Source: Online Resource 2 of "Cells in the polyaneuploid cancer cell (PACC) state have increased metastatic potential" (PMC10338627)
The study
The authors treat the human prostate cancer line PC3 (PC3-luc) with 6 µM cisplatin for 72 h, then keep the survivors in drug-free medium for 10 days. They call these survivors cells in the "polyaneuploid cancer cell (PACC) state", defined by enlarged size and increased genomic content. They compare their movement, mechanics and survival when detached with those of untreated parental PC3 cells.

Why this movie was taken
It is the PACC-state example for the motility comparison; Online Resource 1 is the untreated parental counterpart. Cells sat in an Ibidi µ-Slide Chemotaxis chamber and single cells were tracked by hand in ImageJ. The text links the movie to the condition with uniform 20% serum (no gradient), though the caption does not name the condition. Single panel, greyscale transmitted light, no fluorescent marker; 10X objective, one image every 30 min for 24 h (48 frames). No clock or scale bar is visible in the frames supplied.

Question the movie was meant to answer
How do individual PACC-state cells move over a day, in terms of path length, net displacement and straightness?

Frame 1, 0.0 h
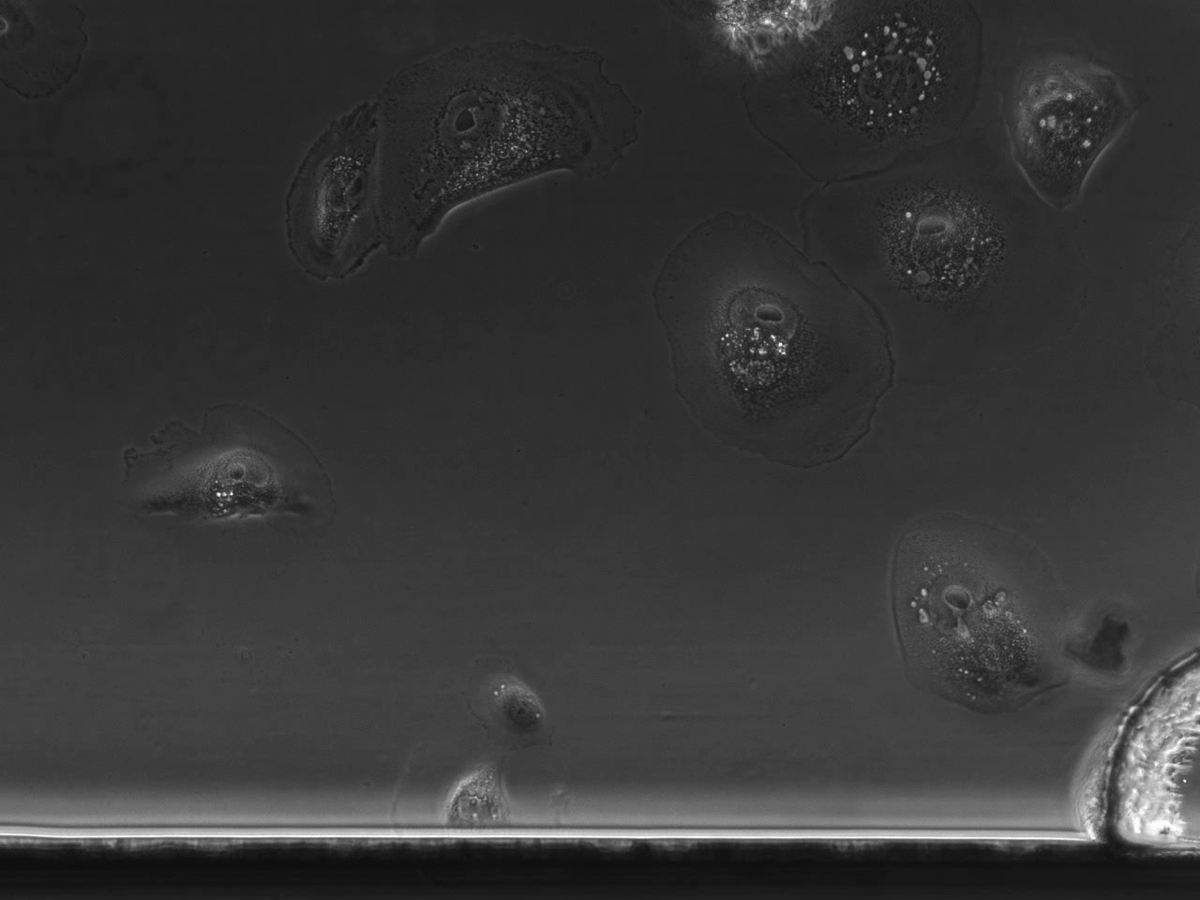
These are PC3 prostate cancer cells that survived cisplatin, probably by replicating DNA without dividing, and have had ten drug-free days to spread and grow. Each crawling cell works as a coupled machine: Arp2/3-driven actin polymerisation pushes a thin lamellipodium forward, integrin adhesions grip the substrate, and myosin II contraction pulls up the rear. Whether that yields displacement depends on one front winning over the others. The movie asks how far and how straight such cells go, apparently in uniform serum, which should stimulate motility without giving it a direction.

At the start the cells are sparse, well attached and mostly very spread, with wide, nearly transparent lamellae around a thick, granular centre. In several, a rounded nucleus encloses a strikingly large nucleolus, which suggests heavy ribosome production. The bright perinuclear granules and vacuoles are probably lysosomes, endosomes or lipid droplets; phase-type contrast cannot tell them apart. Polarity already varies: the large fan-shaped cell and the one nearer the chamber wall have a broad lamella opposite a concave or straight, thick edge, as expected of a front and a contractile rear. Others, including the enlarged one, are spread almost all round, with no clear front. One much smaller cell lies free near the wall, so the population is mixed; another cell is partly hidden by the wall, and its full size cannot be judged. One frame shows shape, not movement.

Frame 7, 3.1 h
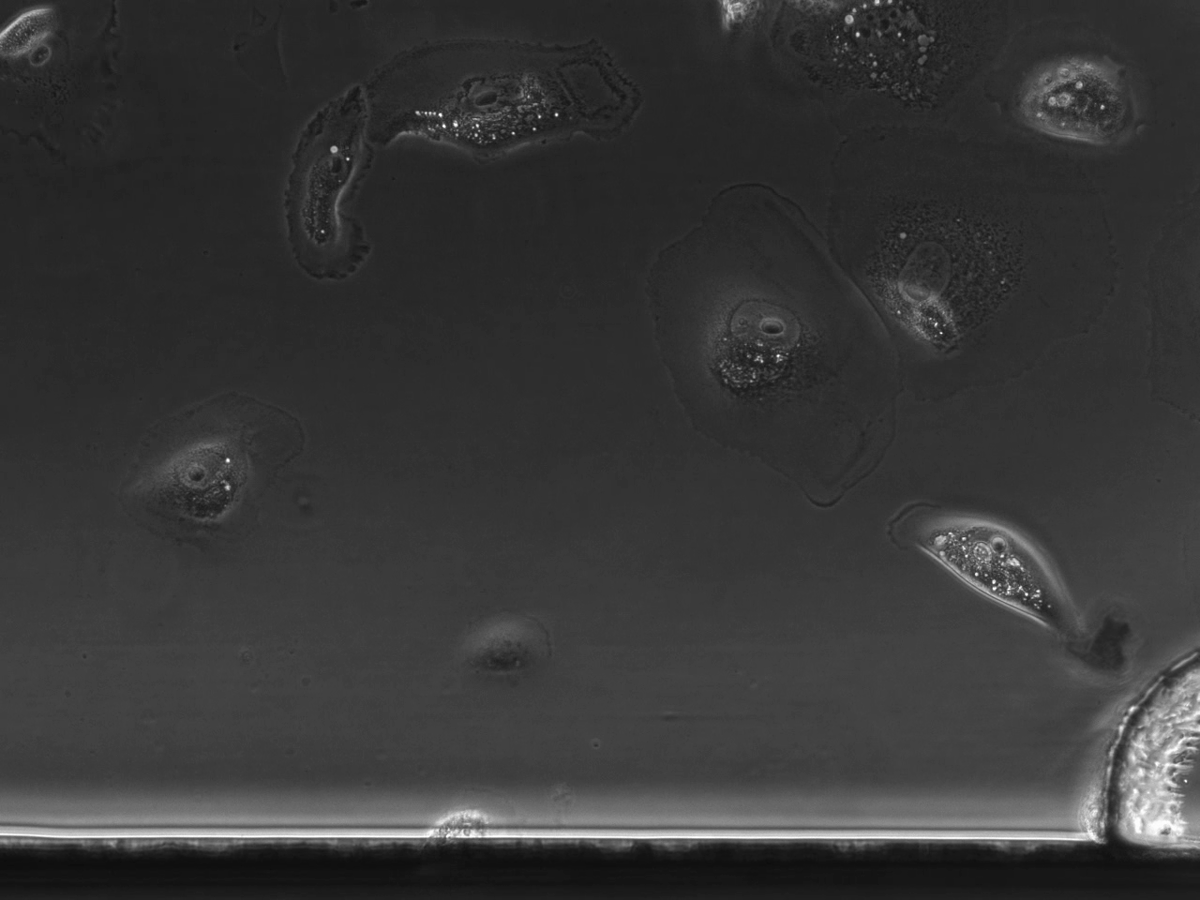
Over these three hours, the cells mostly reshape around nuclei that shift by no more than about one nuclear width, and rear retraction outpaces advance at the front. The cell beside the dark clump loses most of its broad lamella between 0.5 and 1.5 h and thickens into a taper still anchored there, its nucleus drawn away from the retracting margin. Adhesions probably released along that margin while myosin II contracted, and the cell has only just sent out a small lamellipodium at the opposite end. The cell at the upper edge similarly pulls in its pointed tail around 1.5 to 2 h.

The fan-shaped cell draws up its concave rear while its leading margin hardly moves. Its partner hollows on the facing side, so their contact shrinks. The cell next to the enlarged one moves its nucleus and granules toward their shared border, the opposite of repulsion so far. In parental PC3 cells, contact repulsion runs through EphA receptors and RhoA [PMC4058079]. The enlarged cell extends one lobe, but its nucleus barely moves.

The straight rear noted earlier was transient: that cell turned it within an hour and shifted sideways. The small free cell, in contrast, travels behind a steady front, nearly a full nuclear width away from the wall.

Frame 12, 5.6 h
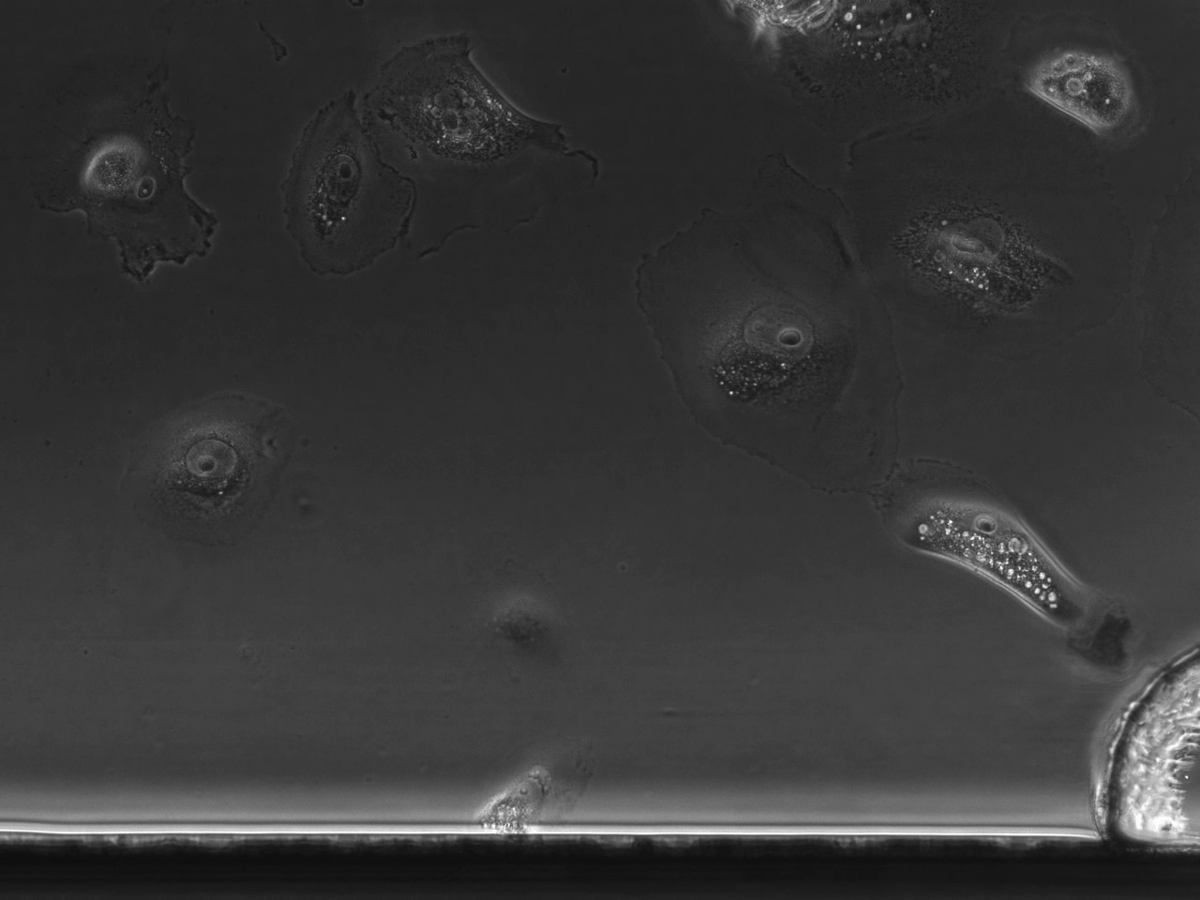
The population now splits between one cell that travels far and several that mostly re-polarise. The cell entering at the upper-left corner moves its nucleus by nearly three nuclear widths in these two and a half hours: its lamella pushes inward by about 4.1 h, then the front slows and turns ragged while the thick body is pulled up behind. Protrusion and contraction thus alternate here, rather than running smoothly.

The fan-shaped cell reverses. Its outer end collapses into a concave, tailed edge by about 4.1 h, and a thin lamella then spreads from the once-concave rear. Its partner fills its hollow side likewise. Probably Rac-driven protrusion has replaced RhoA/myosin contraction there; such switching costs path without net gain.

The enlarged cell's nucleus shifts by less than a third of its diameter. Its neighbour first raises a thick, bright-rimmed bulge at their border by 3.6 h; by 4.1 h its nucleus and granules have started back as the enlarged cell's lobe buckles into a ridge, consistent with contact repulsion. By 5.6 h this nucleus has moved off by about its own width, undoing its earlier approach. The clump-anchored cell's lamellipodium meets the enlarged cell at about 4.1 h and gains little afterwards, with its tail still held. A cell at the wall extends into the chamber, while the small free cell keeps moving away from the wall.

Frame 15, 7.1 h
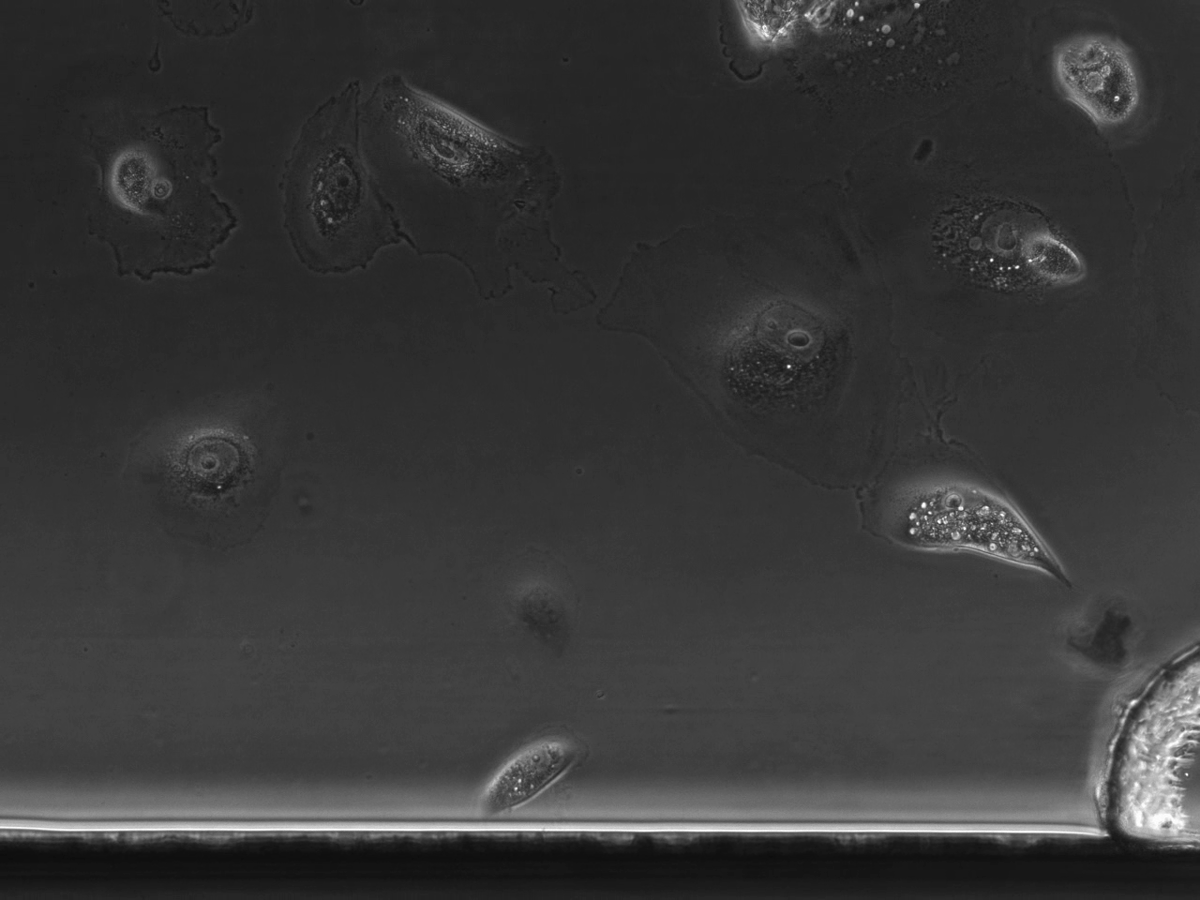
The cells now show the two halves of a migration step coming apart in time. In the clump-anchored cell, the lamella first spreads along the enlarged cell's border by 6.1 h. The tail breaks free of the clump between 6.1 and 6.6 h, and the body shortens into a wedge. Stored myosin II tension probably overcame those rear adhesions, because the nucleus, almost still until 6.1 h, then moves roughly half its width within an hour toward the enlarged cell. By 7.1 h the front has gathered into ragged folds between its neighbours.

The fan-shaped cell completes its reversal: its side tail is absorbed by 6.1 h, the new lamella spreads far, and the opposite edge tightens into a straight, thick rear as the nucleus starts forward. The lamella reaches the enlarged cell's new pointed lobe at 7.1 h. That cell's nucleus still hardly moves.

The wall cell brings its body clear by 6.1 h but keeps its pointed rear at the wall and pauses; the corner cell draws in its rear. The enlarged cell's neighbour shifts its nucleus further away and raises a thick bulge at the far end, perhaps contracted cytoplasm, though an overlapping cell is possible.

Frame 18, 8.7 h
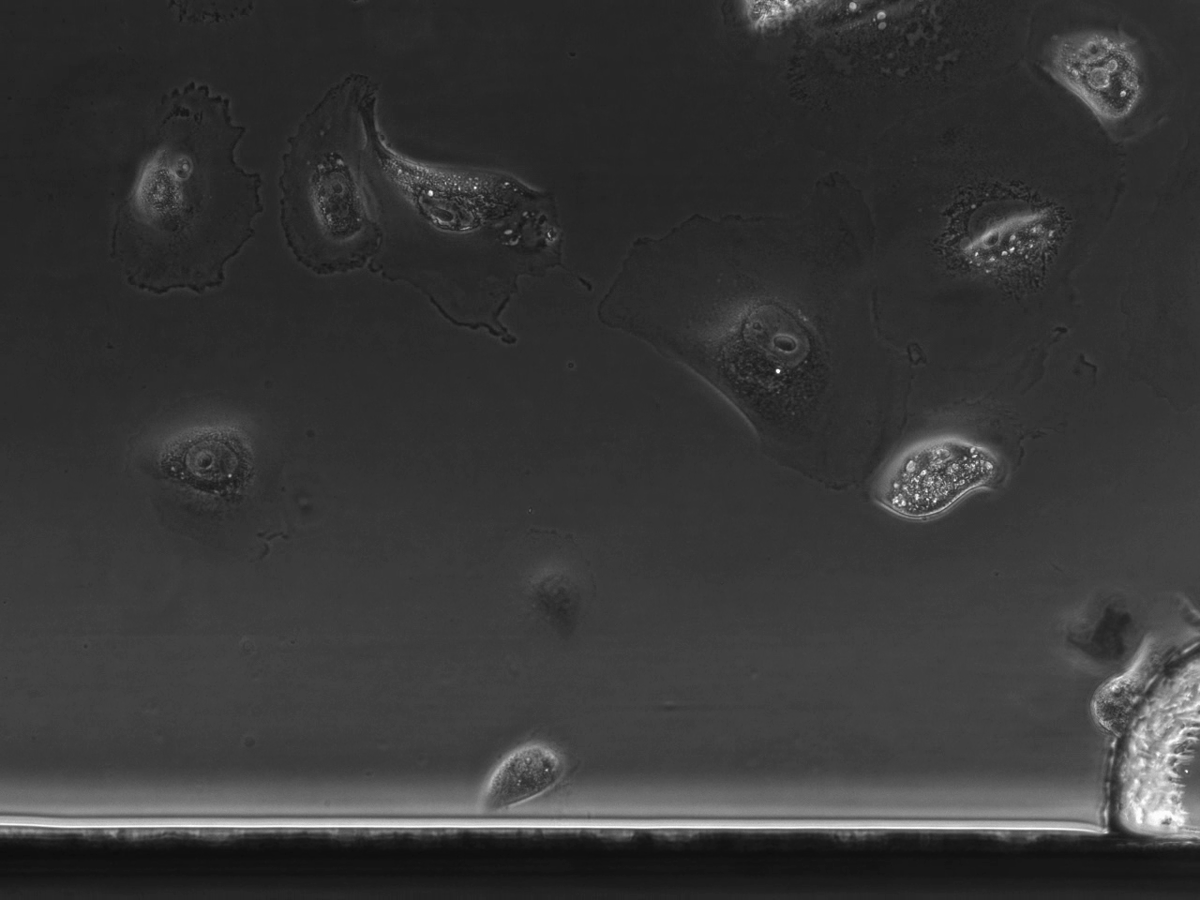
Rear contraction now turns into real displacement in two cells. The fan-shaped cell draws its nucleus forward steadily by roughly a nuclear length, so its reversal has become a step. Its straight rear bows into a deep concave edge, still pinned by a tail beside its partner, as expected of myosin II tension between surviving adhesions. The lamella touching the enlarged cell shrinks to a thin strand while a new front opens into free space, perhaps contact inhibition.

The formerly clump-anchored cell had released only partly: a pointed tail remained and retracts between 7.7 and 8.2 h. The body then compacts behind a lamella spread between its neighbours. The corner cell brings its nucleus and rear up behind a slower front.

The enlarged cell's nucleus shifts little as one margin tightens. In its neighbour, the bulge becomes a ridge over the nuclear region, leaving contraction or overlap unresolved. A cell emerging at the curved chamber edge travels along it, perhaps guided by that boundary.

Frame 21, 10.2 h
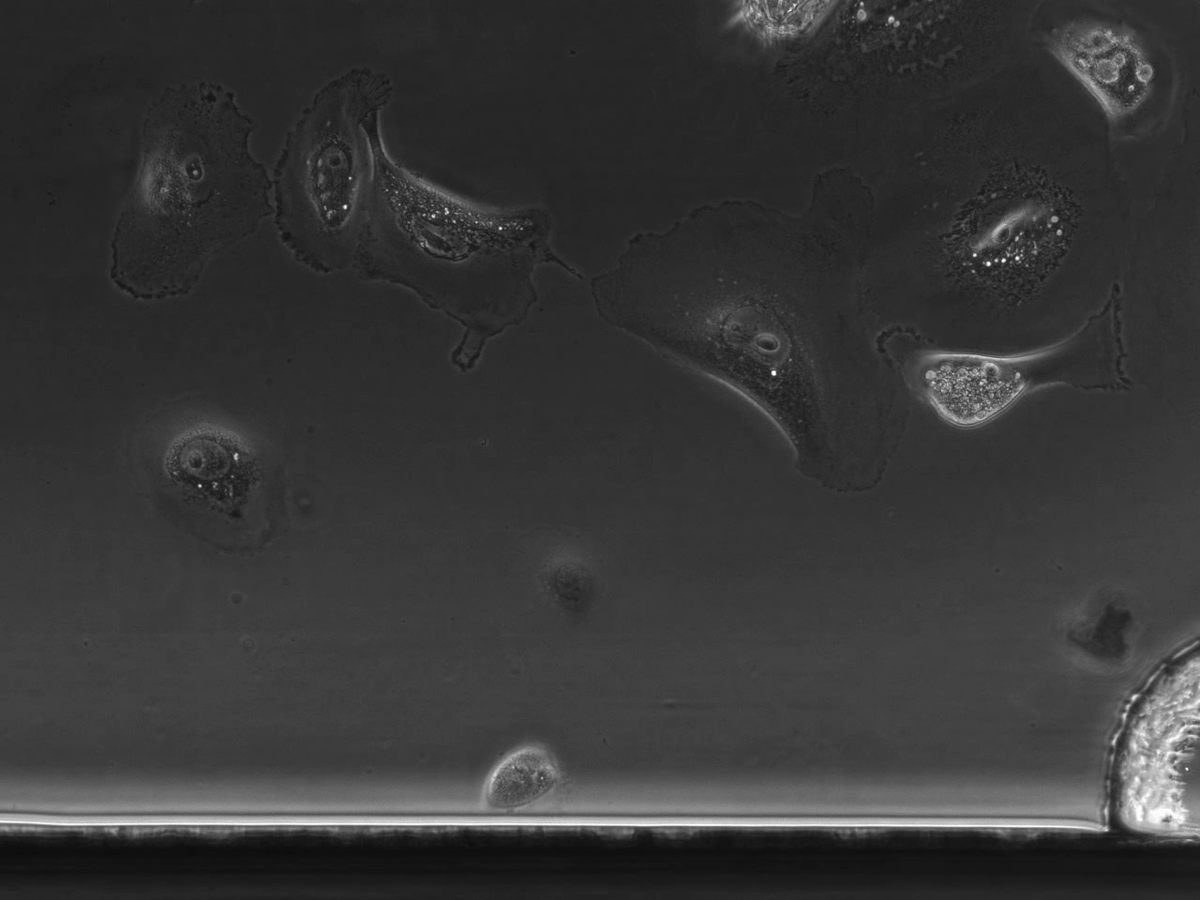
The formerly clump-anchored cell breaks up its front and builds a new one without stopping. Its lamella splits into ragged, competing protrusions by 9.2 h, and the body rounds up. By 10.2 h one protrusion has widened into a fan joined by a tapered stalk, while a small one persists on the opposite side. The body advances steadily by about its own width, but nearly at right angles to the new fan, so its path may bend. Rac-driven actin assembly probably reinforces the winning arm and starves the rest.

The fan-shaped cell now stalls: its concave edge stays pinned by the tail and by a strand reaching the enlarged cell, while its front advances little beyond a narrow finger. The enlarged cell sharpens its own concave edge and ruffles opposite, gaining polarity but little nuclear displacement.

The corner cell's lamella meets the fan-shaped cell's partner around 9.7 to 10.2 h, while its nucleus edges only slightly that way. The chamber-edge cell, a compact rounded body behind an extended front, covers at least its own width every half hour, the fastest movement so far, and follows the curve out of the field, cutting its track short.

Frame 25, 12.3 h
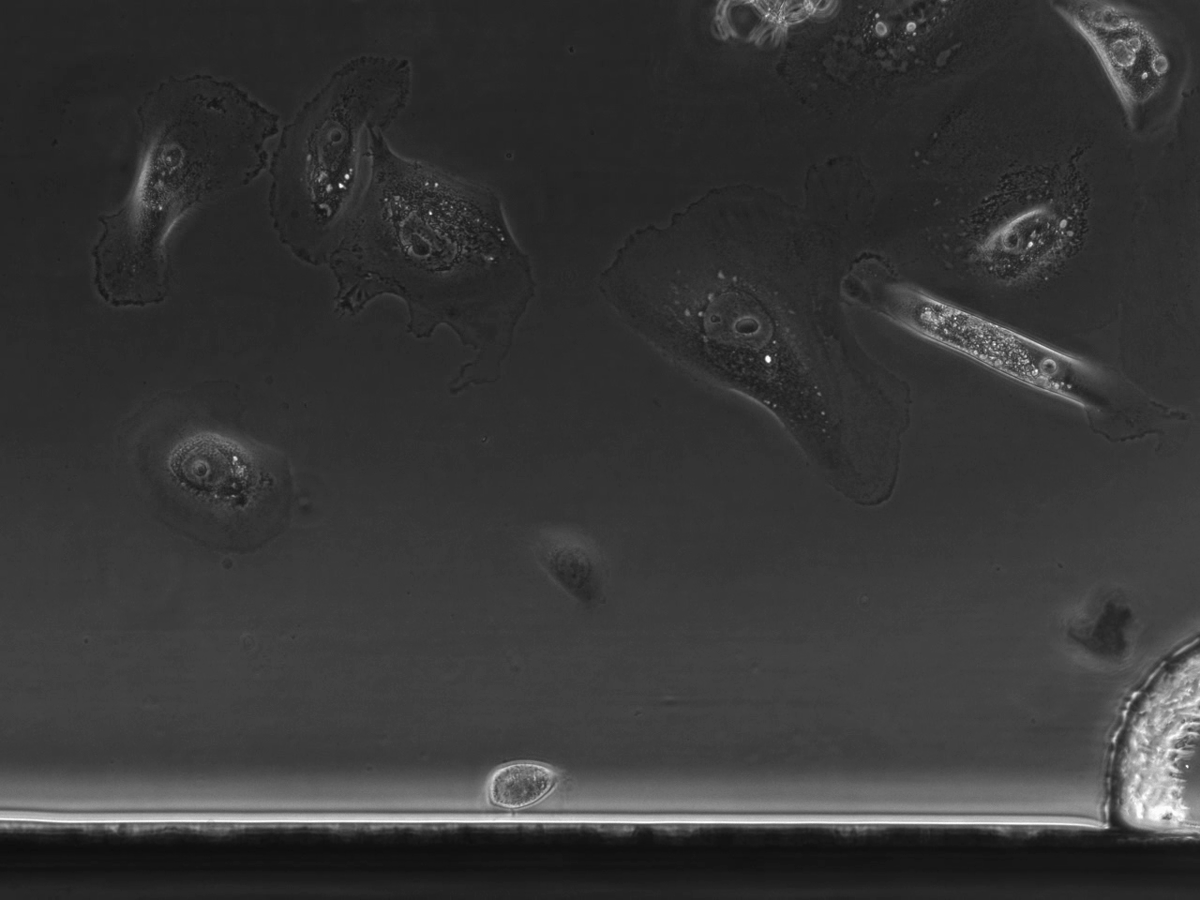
The cells now spend much of their effort pulling against themselves. The formerly clump-anchored cell stretches from a rounded body into a straight bar by 11.7 h, held between protrusions at both ends. Its nucleus first slides by about its own width to the fan side, ahead of the granules, and the body centre moves less than half the body's starting width, mostly before 11.2 h. Then both nearly stop, as expected when actomyosin tension pulls on two opposed sets of adhesions. My earlier idea that the winning arm would starve the other now looks wrong, since the small protrusion first enlarges against the enlarged cell and narrows only by 12.3 h. The corner cell likewise cinches into a thick waist between two lamellae, mostly after 11.7 h, and its nucleus slips back.

The fan-shaped cell loses its strand to the enlarged cell by 10.7 h. Its concave edge then relaxes and bulges outward while the former front scallops between remaining attachments: probably a second switch of polarity. The enlarged cell's nucleus creeps away from its concave edge by only a fraction of its diameter.

The upper-edge cell instead glides slowly and straight, a long taut rear behind and a crescent lamella ahead, so stable polarity is possible here. The small free cell stops by about 11.2 h, and the wall cell rounds into an oval.

